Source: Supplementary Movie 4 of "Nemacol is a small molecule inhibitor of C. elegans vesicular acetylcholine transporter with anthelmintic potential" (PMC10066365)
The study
The authors take small molecules from an earlier screen for compounds that affect the motor activity of the free-living nematode Caenorhabditis elegans. They place worms on agar containing a compound, watch how they move at set times, and ask what the compound acts on and whether it could be useful against parasitic nematodes.

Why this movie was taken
It is one of a set of movies documenting the posture and movement of worms on or off one compound, Nemacol-1. Three wild-type C. elegans are filmed after 80 minutes on medium containing 60 µM Nemacol-1 and 1% DMSO (the solvent), with a lawn of OP50 E. coli as food. A separate movie shows a worm on DMSO alone. This is a single grey-scale view of whole worms, with no fluorescent marker. The printed title gives the treatment and exposure time. The scale bar is labelled "100 µM", presumably meaning 100 µm. There is no running clock, the frame interval is not given, and many frames are repeats. For this movie the description mentions no touching of the worms.

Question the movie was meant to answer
What body posture and movement does each worm show after 80 minutes on the compound, and do the worms differ from one another?

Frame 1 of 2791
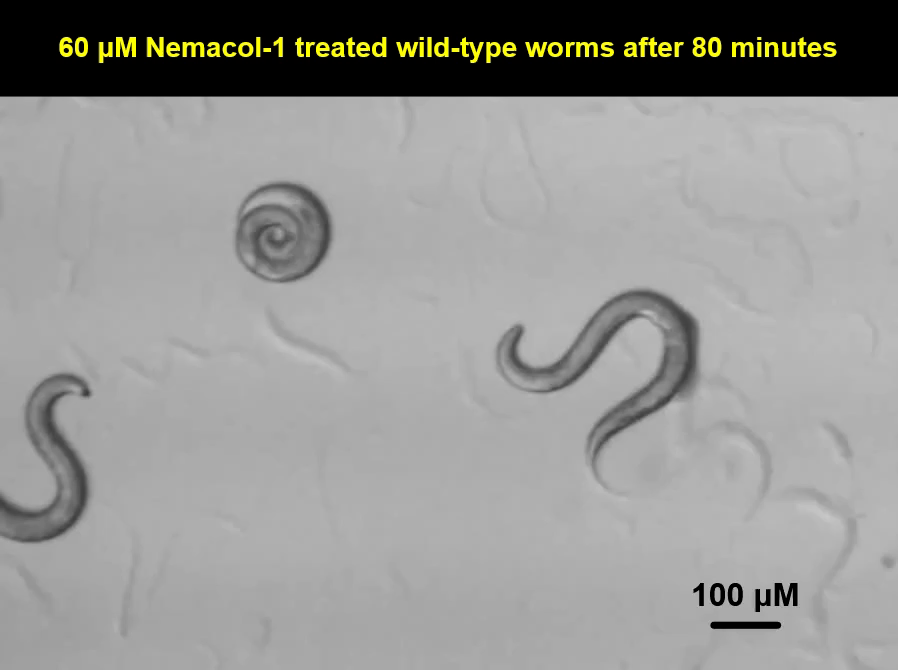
Each worm moves with four strips of body-wall muscle, two dorsal and two ventral. Cholinergic motor neurons excite the muscle on one side, while GABAergic motor neurons, themselves driven by cholinergic ones, relax the opposite side. Worms crawl on their sides, so this alternation passes shallow dorsoventral waves along the body against the internal pressure and elastic cuticle. Tracks in the agar and bacterial lawn record earlier crawling by worms here. The experiment asks how 80 minutes on Nemacol-1 alters this rhythm, and whether it does so equally in each animal.

The three worms already differ. One has wound itself into a tight, flat spiral, so its muscle is shortened along one side for most of its length. The middle worm still holds alternating bends, but they are deep, with the blunt end, probably the head, hooked and the whip-like tail curved. The third, partly out of view, has a similar deep bend and a hooked tip.

In C. elegans mutants with weak acetylcholine synthesis or vesicle loading, coiling is typical, so disturbed cholinergic signalling is a reasonable guess; other imbalances between dorsal and ventral drive could also cause it. One frame cannot separate paralysis from slow or exaggerated movement.

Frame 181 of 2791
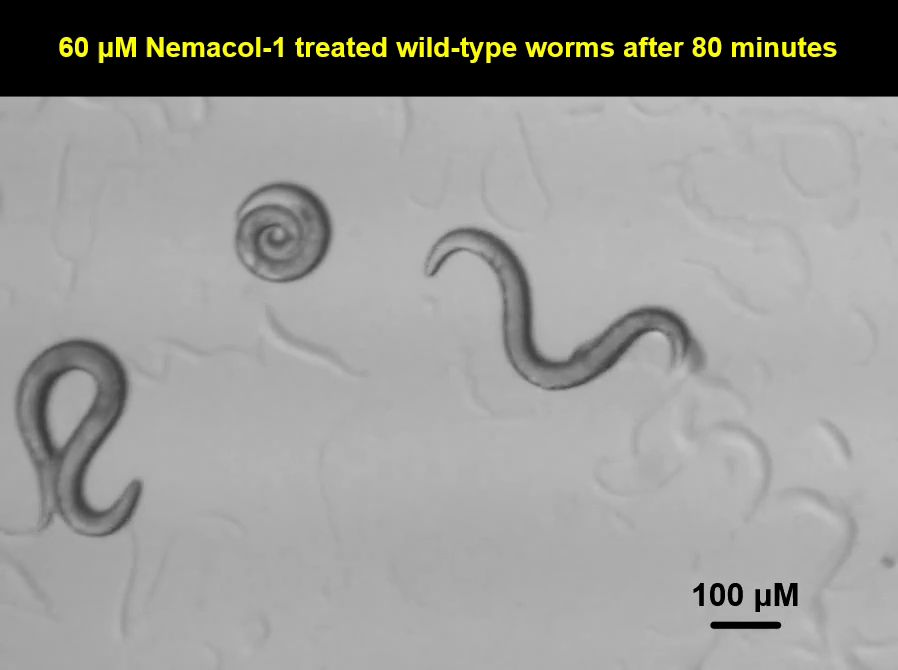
Motor circuits in two of the worms still generate travelling bends, so Nemacol-1 has not paralysed them. The middle worm's blunt end leads while its fine tail withdraws along its own imprint in the lawn, which supports calling that end the head. Its head curls deeply and advances little at first, then relaxes, extends and bends to the opposite side as the body follows. Dorsal and ventral muscles must therefore still alternate, probably with B-type cholinergic motor neurons sensing each bend and passing it tailward, as known in untreated worms.

The partly hidden worm also crawls forward, but its head doubles back alongside its body, leaving an open loop with the flanks touching before the head hooks the other way. Its bending is excessive but reversible.

The coiled worm holds its spiral essentially unchanged. Sustained one-sided contraction could explain this, as could inactivity after coiling. At the same dose, responses clearly differ between animals.

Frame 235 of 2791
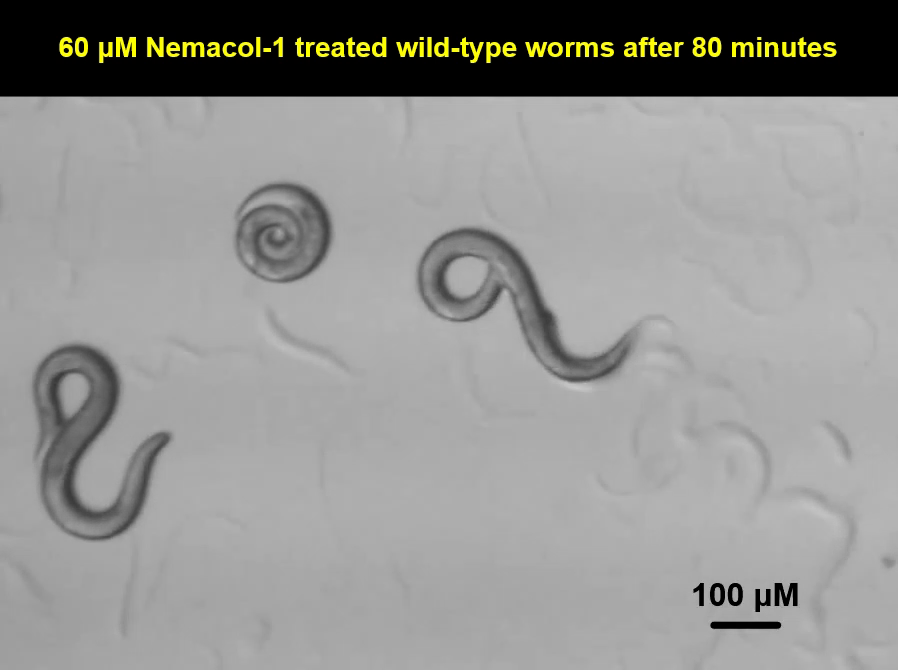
The middle worm keeps bending its head to one side instead of switching, so its forward crawl folds the front of the body into a ring. The head curls steadily inward as the tail leaves its imprint, and the tip meets the worm's own flank late in the interval. The rear still holds an opposing bend and follows the path of the front, so the motor circuit still propagates bends; what seems faulty is how far, or how long, the head bends before reversing.

In untreated worms, cholinergic SMB and GABAergic RME neurons help limit head bending, so altered head-circuit signalling is a plausible guess. Untreated worms also make occasional deep omega turns, so one loop is not proof.

The partly hidden worm feeds its body forward through its loop, which shrinks as the tail follows, while its head straightens and begins to swing outward. It can therefore end a deep bend. The coiled worm remains unchanged.

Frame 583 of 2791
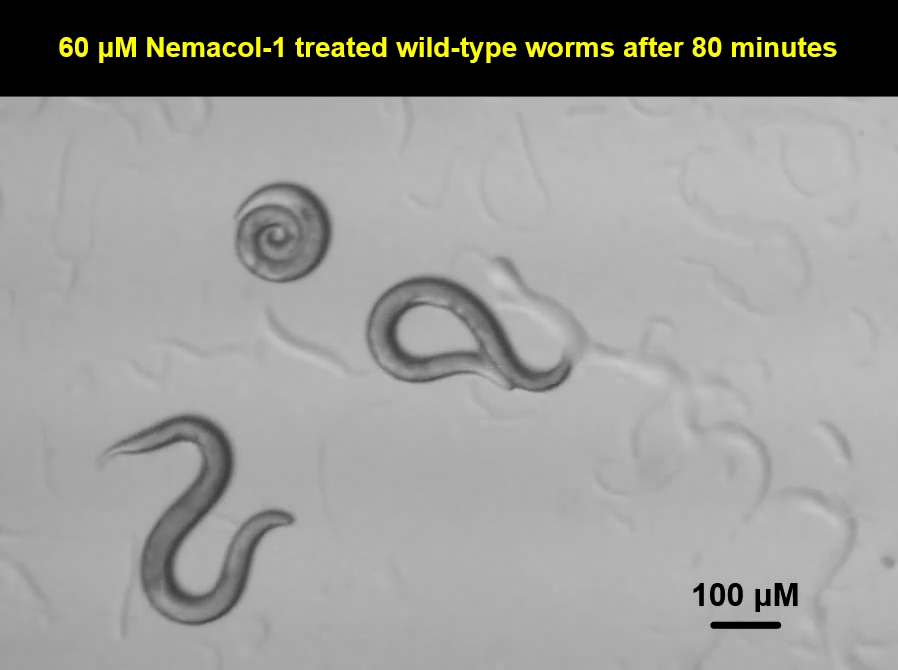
The middle worm's head circuit still switches sides, but each bend runs far enough to close the body on itself before the opposite bend takes over. The head leaves the ring by sliding along its own flank, swings to the other side, and meets the flank at the base of the old ring to form a figure of eight. It then bends back, closing a new loop against the rear of the body. The tail follows the same winding path, so bends still propagate. This refines my last note: dorsoventral alternation survives, but its amplitude is too large or its reversal too late, and loops can close on either side. Repeated looping also makes an occasional omega turn a weaker explanation.

The partly hidden worm crawls fully into view through roughly one cycle of deep, open head bends, with a brief slowdown when mainly its head moves. Its stretch-fed wave probably still works, so its coordination seems less impaired than its neighbour's.

The coiled worm stays wound, so its coil outlasts its neighbour's loops, though whether its muscles are actively contracted remains unclear.

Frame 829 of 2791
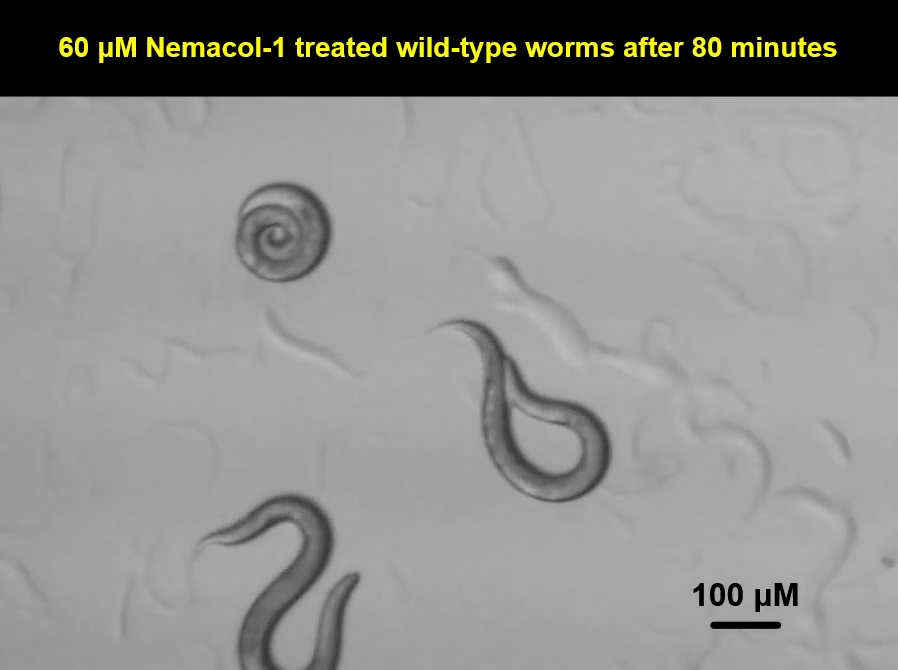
The middle worm's circuit can end a deep bend and relay it, but it closes loops on one side more readily than on the other. Its head slips past its rear and drives forward as the tail drains through the shrinking loop, with a moderate opposite bend in between that stays open. The head then sweeps back in the loop's original direction until it meets its own flank, where it starts to curve the other way. The last two loops therefore use muscle on the same side, as the first ring did; only the figure of eight closed on the other. This corrects my earlier claim that each bend closes on the body. Stronger head drive to the favoured muscle, or later termination of it, would fit, perhaps through cholinergic SMD or SMB neurons. Normal omega turns are ventrally biased too, and dorsal and ventral cannot be told apart here.

The other crawler bends deeply to one side, then about as deeply to the other, and its tail follows the same path. Its hairpin bends stay open, so alternation looks more balanced despite high amplitude.

The coiled worm remains essentially unchanged, showing no sustained attempt to unwind.

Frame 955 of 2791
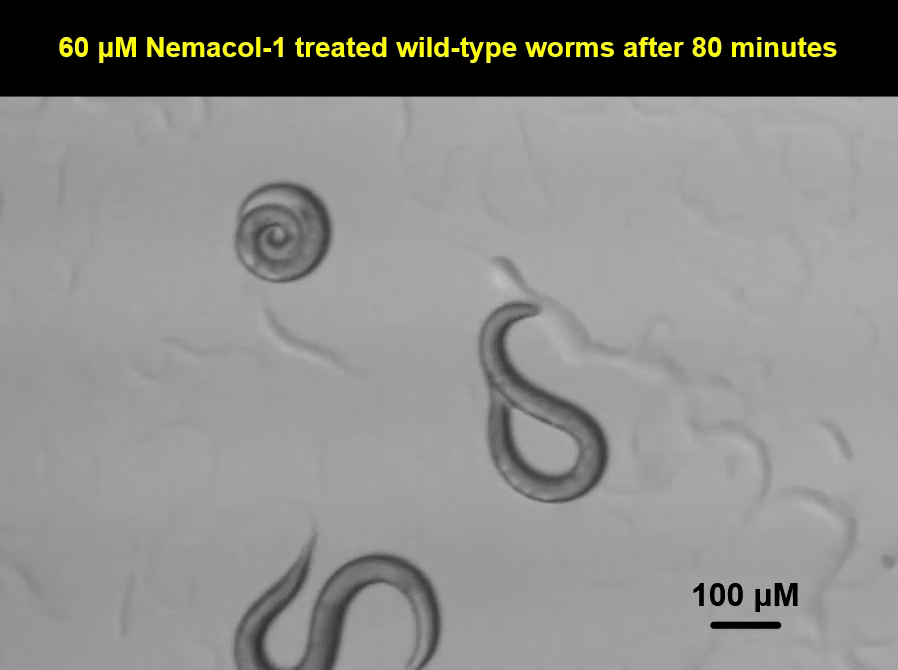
The middle worm's head circuit ends its long one-sided bend and switches fully to the opposite muscle. After meeting its own flank, the head creeps across the tail region, then emerges and hooks strongly the other way while the tail slips back to the crossing point, so body and hook form a second figure of eight. The head's slow passage followed by a larger advance could reflect friction against its own body or a delayed switch, though repeated frames make speed unreliable. This opposite bend is deep, which weakens my earlier case for a fixed bias to one side; late termination of bends on either side now fits better.

The partly hidden worm moves more steadily: its head arcs over into one open hairpin, away from its tail, while the tail follows the preceding bends. Its stretch-fed wave still relays deep, alternating bends without closing a loop.

The coiled worm has not unwound, so the three responses remain distinct.

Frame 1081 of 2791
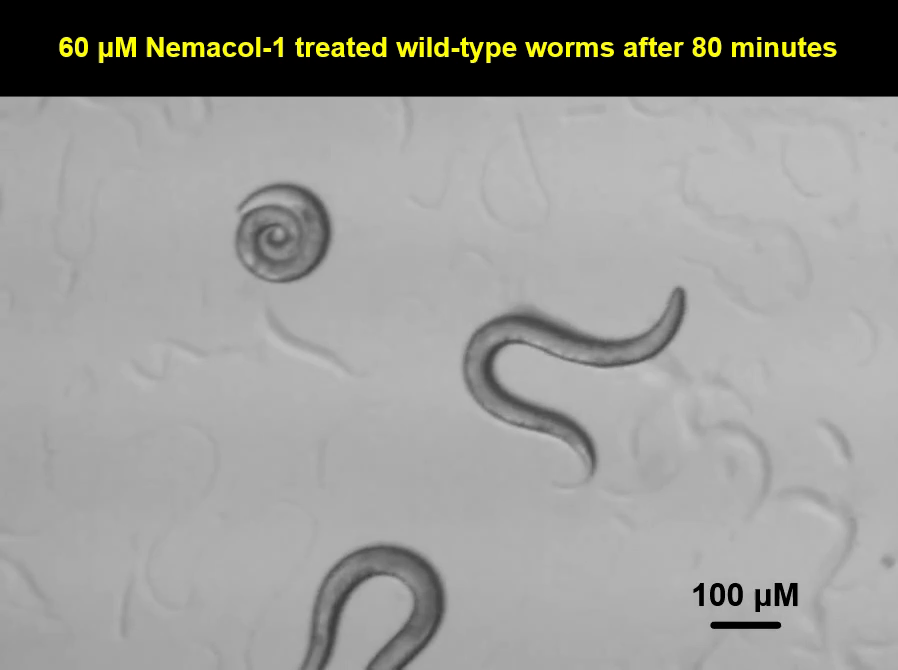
The middle worm's circuit ends its opposite-side bend before the body closes on itself, then switches again. The head extends out of its hook, straightens, and curves progressively back toward the side used for most of the earlier loops. Meanwhile the tail drains through the rear loop until the crossing opens, leaving an open S with the tail imprint behind. The older bends stay nearly fixed on the agar as the body slides through them, so the wave probably still passes tailward with good traction. This reopens the one-sided bias I played down last time: three of the four closed loops so far lie on one side, and bends to the other have mostly stayed open. The one loop that closed there shows that the bias is not absolute, and variable timing of head reversal would also fit.

The partly hidden worm feeds forward through its open hairpin until both ends leave view, so its next head bend cannot be judged. The coiled worm stays wound; its tapered outer end seems slightly lifted late on, perhaps weak muscle activity or passive recoil, but not uncoiling.

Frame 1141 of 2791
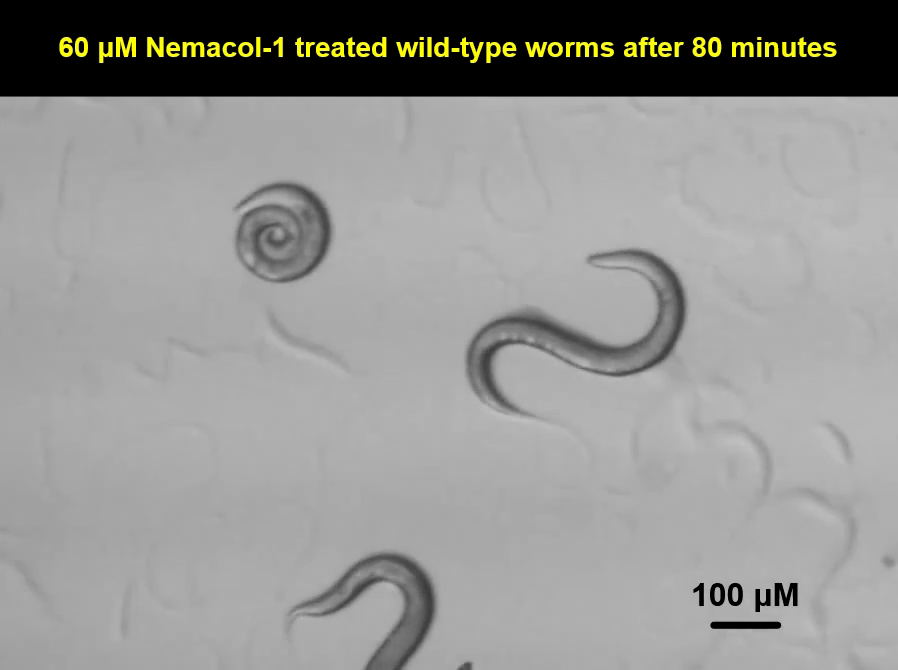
The middle worm's motor circuit relays bends tailward while its head muscles keep contracting on the side that closed most of the earlier loops. The head curls steadily inward as it advances, until it points back over its own body, and the bend grows from a shallow curve into a wide hook that has not yet met the flank. Behind it, an opposing deep bend stays nearly fixed on the agar as the tail slides through and leaves a fine imprint, so thrust is converted into forward travel with little slipping. This supports late reversal or strong drive on that side, but another loop is not certain.

The partly hidden worm draws its tapered tail into view and up toward its open hairpin. A tip appearing outside the hairpin at the end is probably its head, returning through an opposite bend, which would fit preserved alternation.

The coiled worm is essentially unchanged; the slight lift of its outer end has not led to unwinding.

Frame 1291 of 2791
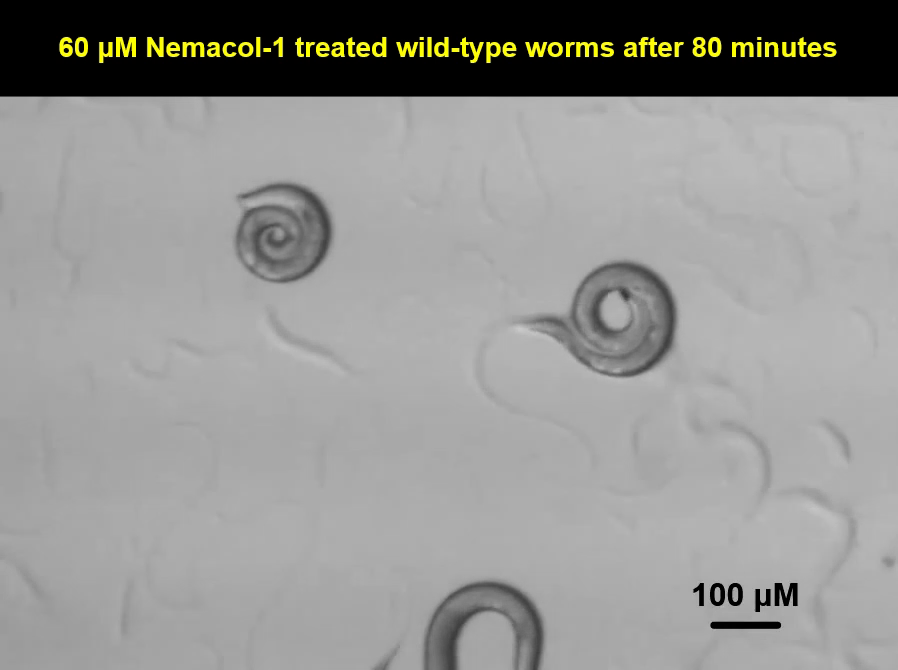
The middle worm's motor circuit fails to switch head bending after the head meets its own flank, so continued forward crawling winds the body into a spiral. The head slides along the inside of the flank and curls more tightly, while the tail follows its imprint toward the coil and the former opposing bend almost disappears. Drive to one side therefore persists along most of the body, strengthening the case for one-sided bias or late termination. The flank and its water film may also trap the head. This shows a possible route to its neighbour's coil, though not that the neighbour formed its coil this way.

The partly hidden worm's head emerges beside the hairpin and arcs over, away from its withdrawing tail, supporting preserved alternation.

The coiled worm's outer end tucks against the spiral, then lifts again. This back-and-forth makes passive recoil alone less likely than I suggested; some muscle activity probably remains, but the coil does not unwind.

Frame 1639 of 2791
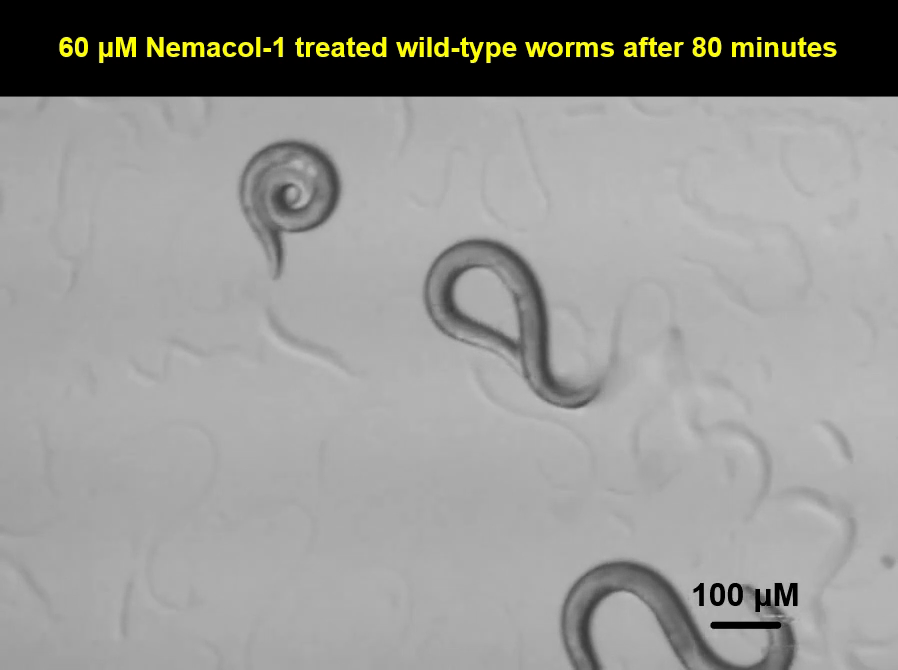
The coiled worm's motor circuit can release its long one-sided contraction and build one on the other side. Its outer end extends and hooks outward, and the inner turns then open, freeing a fine, whip-like tail, so the outer end is the head. For a while the body is an S, bent one way at the head and the other way behind, with a sharp kink between. The head keeps curling and becomes the centre of a new spiral, while the tail is drawn toward it last. Head-to-tail curvature is therefore reversed, so muscle on both sides works. That argues against paralysis or contraction locked on one side; prolonged bouts of one-sided drive fit better. This coil also forms head first, by the route its neighbour has just shown.

The middle worm also escapes its coil, so friction does not trap it permanently. Its head crosses the flank, later emerges through an opposite bend that stays open, and advances as the tail drains from the loop. The next bend returns to the coil's side and closes against the body, supporting a bias in this animal.

The partly hidden worm's head passes through successive opposite hairpins, still alternating without coiling. The worms therefore seem to differ mainly in how promptly they end a bend.

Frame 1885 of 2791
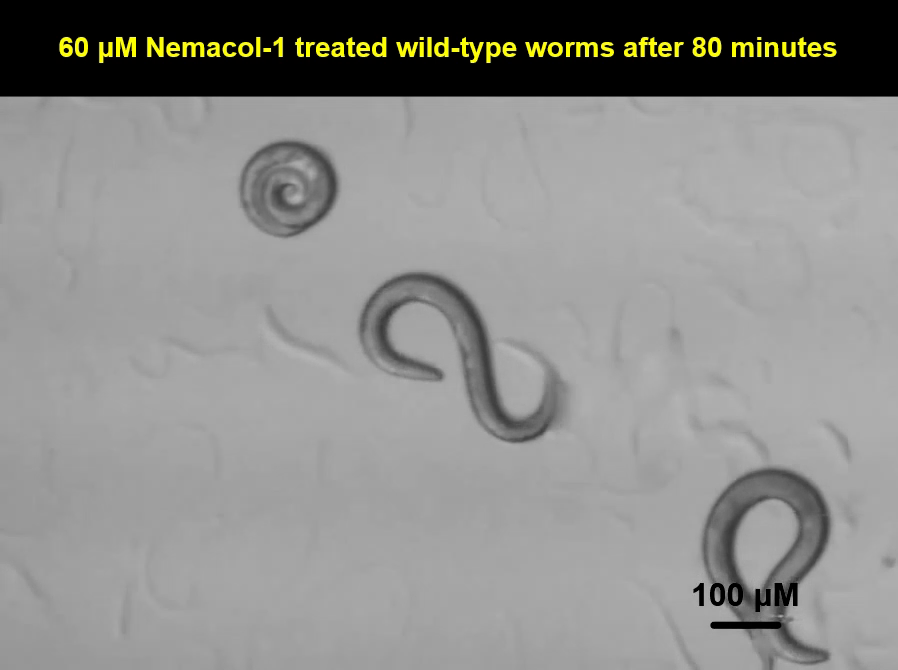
Late termination of bends on either side now explains the middle worm better than a fixed one-sided bias. Its head leaves the earlier loop past the tail and hooks to the opposite side, and that bend grows until it closes on the flank, the second loop on that side. The head then passes the tail, switches again and curls deeply while the tail drains through, opening the loop. Dorsal and ventral muscles can therefore both be over-driven, and the wave still reaches the tail, although loops on the other side remain more frequent. A slow or weak switch in the head circuit would do this, perhaps through disturbed cholinergic signalling.

The partly hidden worm does the same: its head arcs over and closes a ring against its own body, and a tip, probably the head, then emerges with an opposite hook. Its flanks had also met around a loop at the start, so it only sometimes alternates without closing; its defect now looks like its neighbour's.

The coiled worm draws in its tail early and then holds its spiral, so its release was brief and inactivity between bouts remains possible.

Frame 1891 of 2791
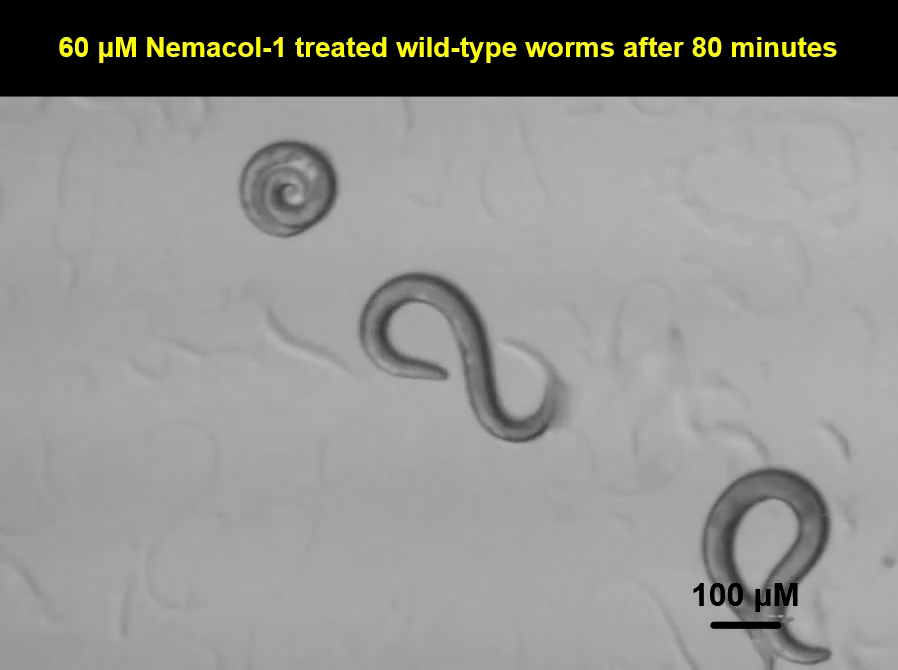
The middle worm's head muscles are still holding the bend they began after the last switch, with no sign yet of the opposite side taking over. The head tip creeps a few micrometres toward its own flank, narrowing the gap without touching, while the deep bends behind it stay in place on the agar. The body is therefore probably feeding forward along its own track rather than curling more sharply, as expected if forward drive continues while head reversal is late. The step is too brief to show whether this bend will close or end in time.

The partly hidden worm's protruding tip, probably its head, reaches very slightly farther out with its hook kept, and its ring stays closed. The coiled worm does not change. Nothing here alters the reading of late bend termination, and so short an interval cannot separate a pause from slow movement.

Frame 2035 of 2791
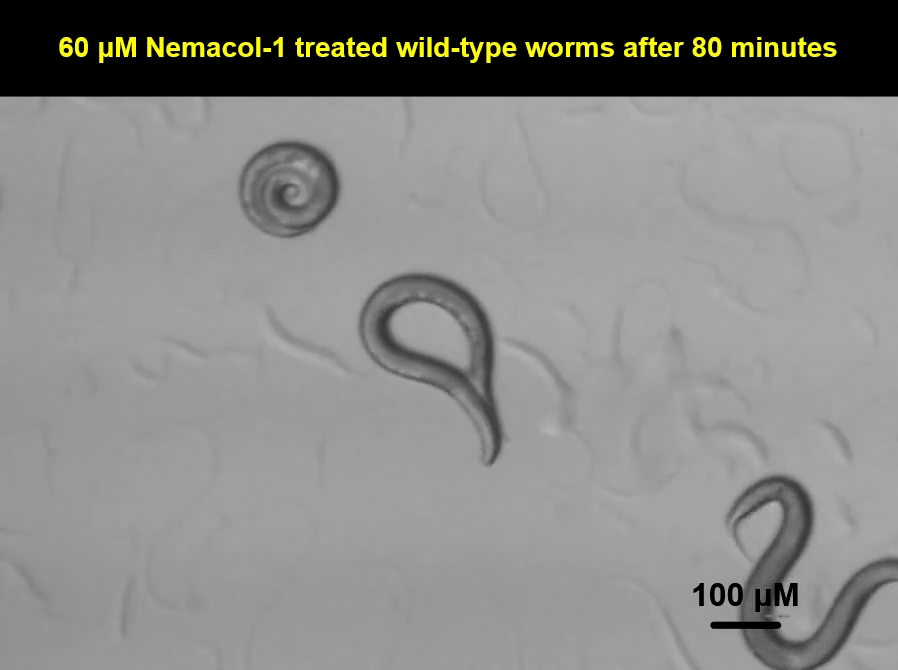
The partly hidden worm now ends a deep bend in time. Its protruding tip swings upward, advances and bends to the opposite side as it leaves view, while the ring shrinks and opens and the fine tail is drawn through. This confirms that the tip was the head, and shows that late switching varies from bend to bend even within one animal.

The middle worm's bend does close: its head meets the flank and stays pressed there while the tail slowly draws in. The head then slides alongside the tail and turns slightly the other way. The head circuit may be switching, or the flank may simply be deflecting it.

The coiled worm briefly pushes out its tail, which is the outer end of the new spiral, and the tip changes angle before tucking back in. The muscle there is probably active, but this attempt does not spread along the body. The earlier release began with the head on the outside; now the head lies at the centre, which may make the coil harder to open. Complete inactivity between bouts becomes less likely.

